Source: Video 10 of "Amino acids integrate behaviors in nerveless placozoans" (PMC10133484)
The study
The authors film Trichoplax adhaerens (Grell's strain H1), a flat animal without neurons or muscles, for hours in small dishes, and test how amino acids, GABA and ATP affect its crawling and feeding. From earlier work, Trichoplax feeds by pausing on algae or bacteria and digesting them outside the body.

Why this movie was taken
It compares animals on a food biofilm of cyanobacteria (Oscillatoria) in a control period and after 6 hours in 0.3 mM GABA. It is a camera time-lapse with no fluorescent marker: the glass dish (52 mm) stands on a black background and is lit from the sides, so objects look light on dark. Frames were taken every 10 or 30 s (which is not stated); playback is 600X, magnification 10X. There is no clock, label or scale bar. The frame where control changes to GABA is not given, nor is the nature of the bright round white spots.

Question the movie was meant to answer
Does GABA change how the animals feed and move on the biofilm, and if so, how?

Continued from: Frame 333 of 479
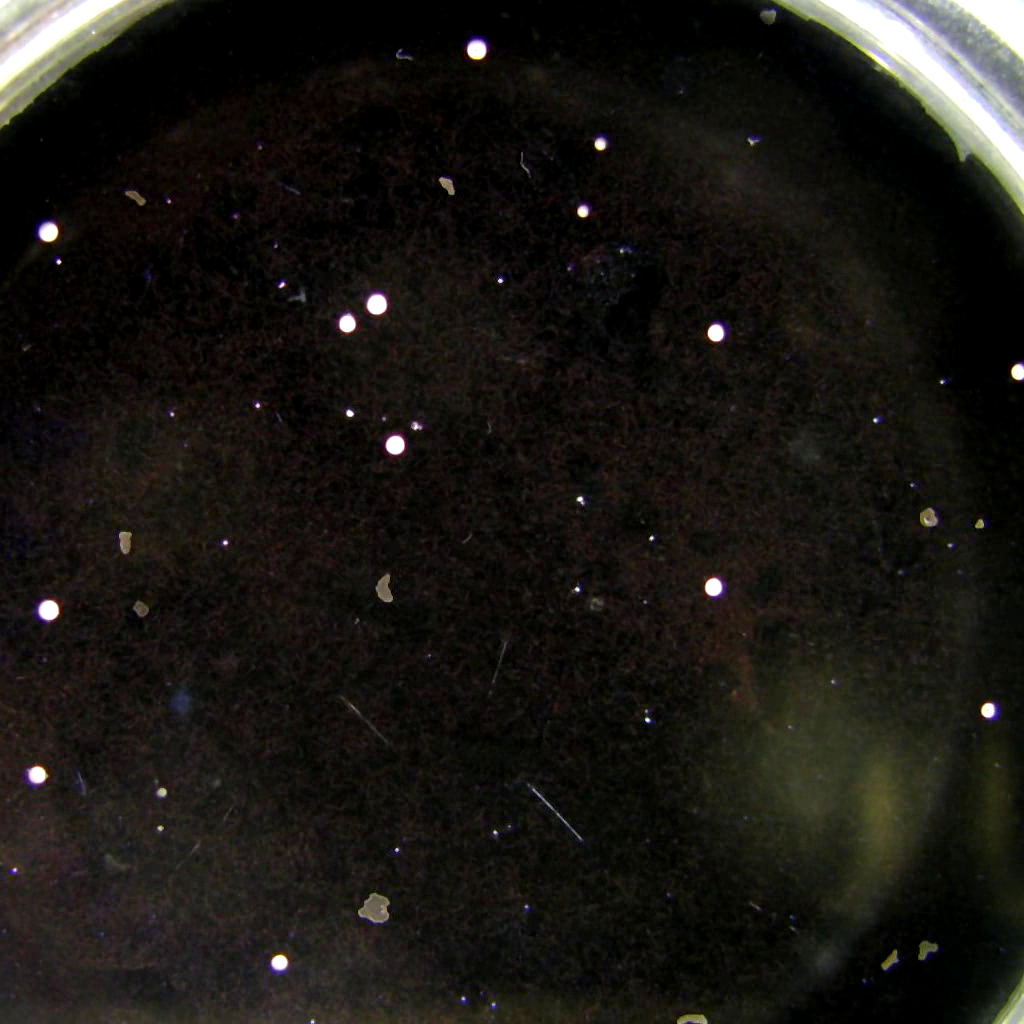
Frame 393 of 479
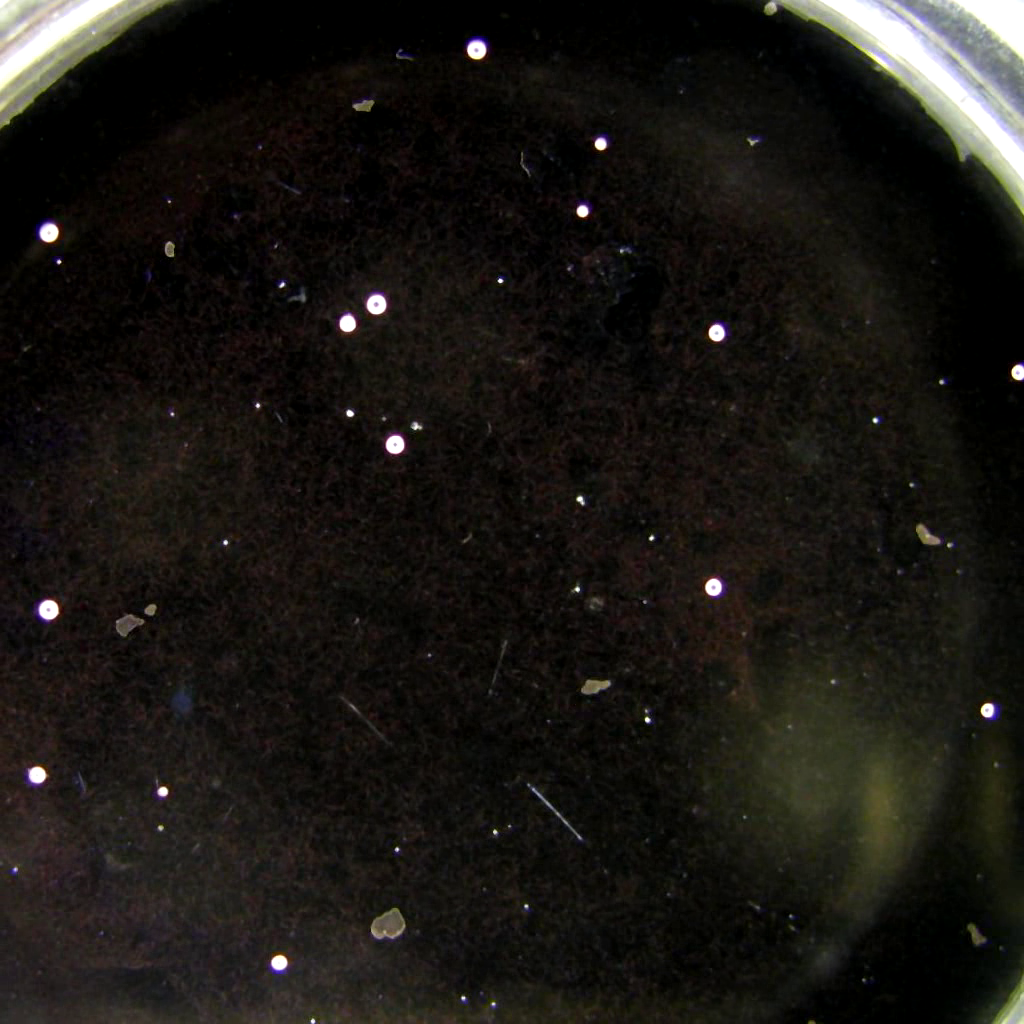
The large animal resumes regular feeding-like cycles: it spreads, holds still and contracts near frames 339, 358 and 380, about every 20 frames (3 or 10 minutes), creeping less than a body width. That is close to the control rhythm, so this cycle survives prolonged GABA. By the side rim, an animal leaves the spot where it had paused repeatedly, circles through several body lengths and comes back close to it; the film it uncovered has lost about a third of its brightness since its earlier pauses, so film still disappears beneath resting animals.

Most travellers loop rather than cross the dish, so gliding keeps them over the same area. One swings out past a bright sphere, returns to the small disc it lay near, and settles beside it in the last quarter of the interval, broadening into a lobed sheet as if its ventral cilia were slowing. The former neighbour of the upper disc turns back too and balls up briefly before reopening. This supports the local-searching guess, but control animals also curved back, so it cannot yet be credited to GABA.

The small disc keeps its place. Fewer animals are in view because some leave at the edges, so visible numbers say little about fission. One small sphere brightens in place, consistent with a growing gas bubble.

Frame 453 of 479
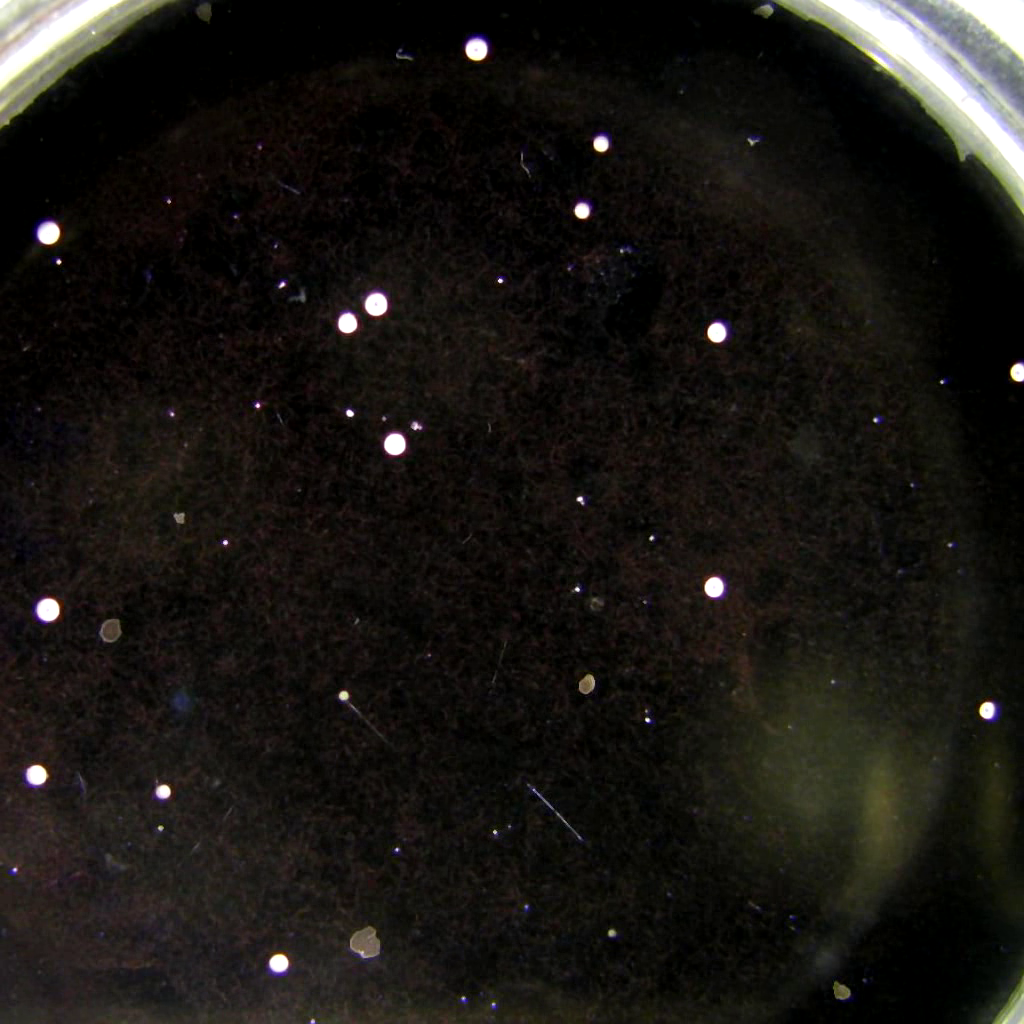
The population splits more clearly into residents and leavers. Three animals hold their ground: the central one, the large one, which creeps under a body width, and the traveller that had stopped beside the small disc. All three repeat the same cycle. The central animal, after a long run without stopping, shrinks to a small bright body, reopens into a disc, and tightens again near frames 426 and 451, spreading farther each time. The large one contracts near 399, 420 and 441, and the former traveller near 405, 424 and 442. The interval of about 20-25 frames (3-4 or 10-12 minutes) matches the control animals, and the spread phases are nearly motionless, as if contraction and ciliary arrest recur together. These are probably feeding cycles, so feeding-like behaviour can restart in animals after hours in GABA, though digestion itself is not visible.

The small disc, previously a stayer, glides several of its own lengths away as a changing strip, so the paired animals exchange roles. Two others leave the view and one reaches its upper edge, while another near the rim turns back and wanders. Residence thus still ends individually after GABA.

A new, stationary spot brightens at a fibre's tip, probably a nucleating gas bubble.

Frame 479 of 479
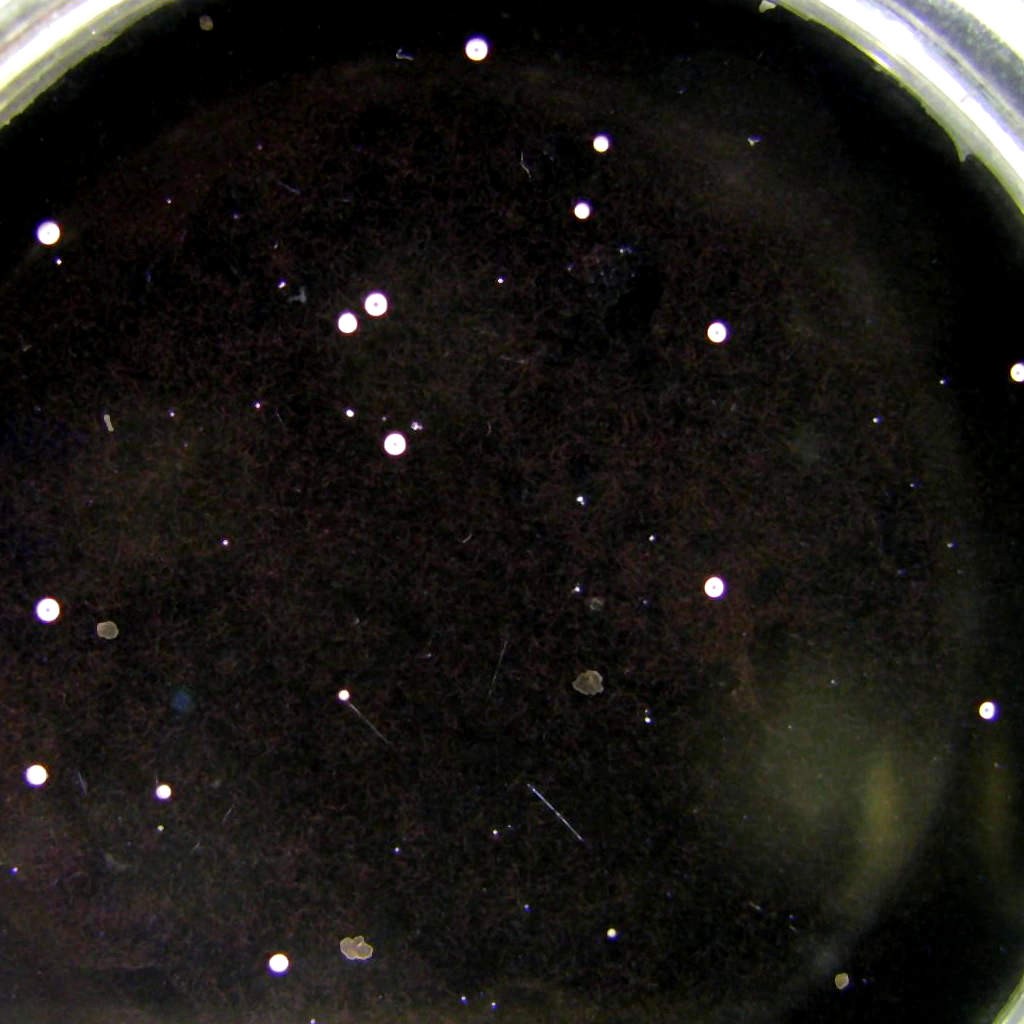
The resident animals keep cycling in place. The central one spreads from a compact body into a disc, holds it, tightens about two-thirds of the way through, then opens into its broadest, most lobed outline yet. Its contractions are 21-22 frames apart (about 3.5 or 11 minutes), slow enough to reflect coordinated epithelial contraction and relaxation, probably paced by secreted signals. Its neighbours, the disc near the side of the view and the large animal, also tighten once near frame 462 and re-spread within a body width, so ciliary travel stays largely arrested. The three are not in step, so each probably keeps its own rhythm.

Of these animals, only the small former stayer travels, gliding several of its own lengths as it passes through triangle, compact body and thin bar. The spot at the fibre's tip brightens in place, as a growing bubble would.

After GABA, gliding, stopping and the spread, hold and contract cycle all persist, at close to the control interval. Film under the disc near the side of the view is darker than at the start of the GABA half, which fits continued feeding. If GABA suppresses feeding, it does so here by changing how many animals feed or for how long, not by stopping the cycle itself.

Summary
*Trichoplax* moves and feeds as a flat sheet without nerves or muscles. From other work, ventral cilia propel it; at a feeding pause the body expands, the cilia stop and lower cells release digestive contents, and the body constricts as the pause ends (PMC4558020).

Frames 1-240, very likely control, span about 40 minutes or 2 hours, depending on the frame interval. About thirteen animals glided, touched and parted, each on its own schedule. Many repeated a cycle: spread, hold still, contract. The animal above the patch contracted about every 23 frames (4 or 12 minutes; frames 21-112). Film dimmed beneath stopping places, to about half where one animal stayed (frames 97-183).

The caption puts a six-hour gap between frames 240 and 241. Across it, several new places lost film. Afterwards, very likely in GABA, about eleven animals remained. Several travelled long distances without stopping (241-400) while others cycled in place. Three residents then contracted about every 20-23 frames (400-479), and film still faded beneath some stopping places.

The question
Partly. Six hours in GABA neither paralyses the animals nor abolishes the feeding-like cycle, which keeps close to its control interval (20-25 frames before, 18-23 after). Film loss beneath stopping animals continues at the few places where before and after can be compared.

Travel may increase: tracked animals were nearly still 51% of the time in control and 41% afterwards, and glided fast 25% and 37% of the time. This is weak evidence for reduced feeding. Fast gliding was already rising during control (18% to 36%) and fell again at the end (19%), and the per-animal difference in stillness is within chance. The same tally hardly changes in the study's glycine movie, where its caption reports feeding suppression, so it is too coarse to exclude suppression. Few animals, an unmarked drug addition and no untreated six-hour group prevent a firm answer. The companion clean-glass movie reports animals wobbling in one place after GABA; here many still travelled, so food may change the response.

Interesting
1. The spread, hold and contract cycle keeps its pace after GABA, even in an animal that had travelled for over 100 frames (central animal, 400-479). GABA may influence whether an animal enters feeding rather than the cycle's timer. I am confident of the cycles but unsure of this split. Scoring cycle starts per animal at several GABA doses, with fluorescent cyanobacteria to show lysis, would test it.

2. Broad animals are usually almost motionless and narrow ones glide, in both halves. One signal might arrest cilia and relax the sheet together. Confidence is moderate, since the large animal also glided as a long bar (260-300). Imaging cilia while tracking area, with and without the peptides known to arrest cilia (PMC5612019), would test this.

3. Bright, fixed spheres appeared across the gap, and small ones later grew (273-479). Gas bubbles are likely; oxygen from cyanobacteria is a guess. Changing oxygen could itself alter behaviour and confound the GABA comparison. Use oxygen sensors, dark controls, and untreated dishes filmed after the same six hours.

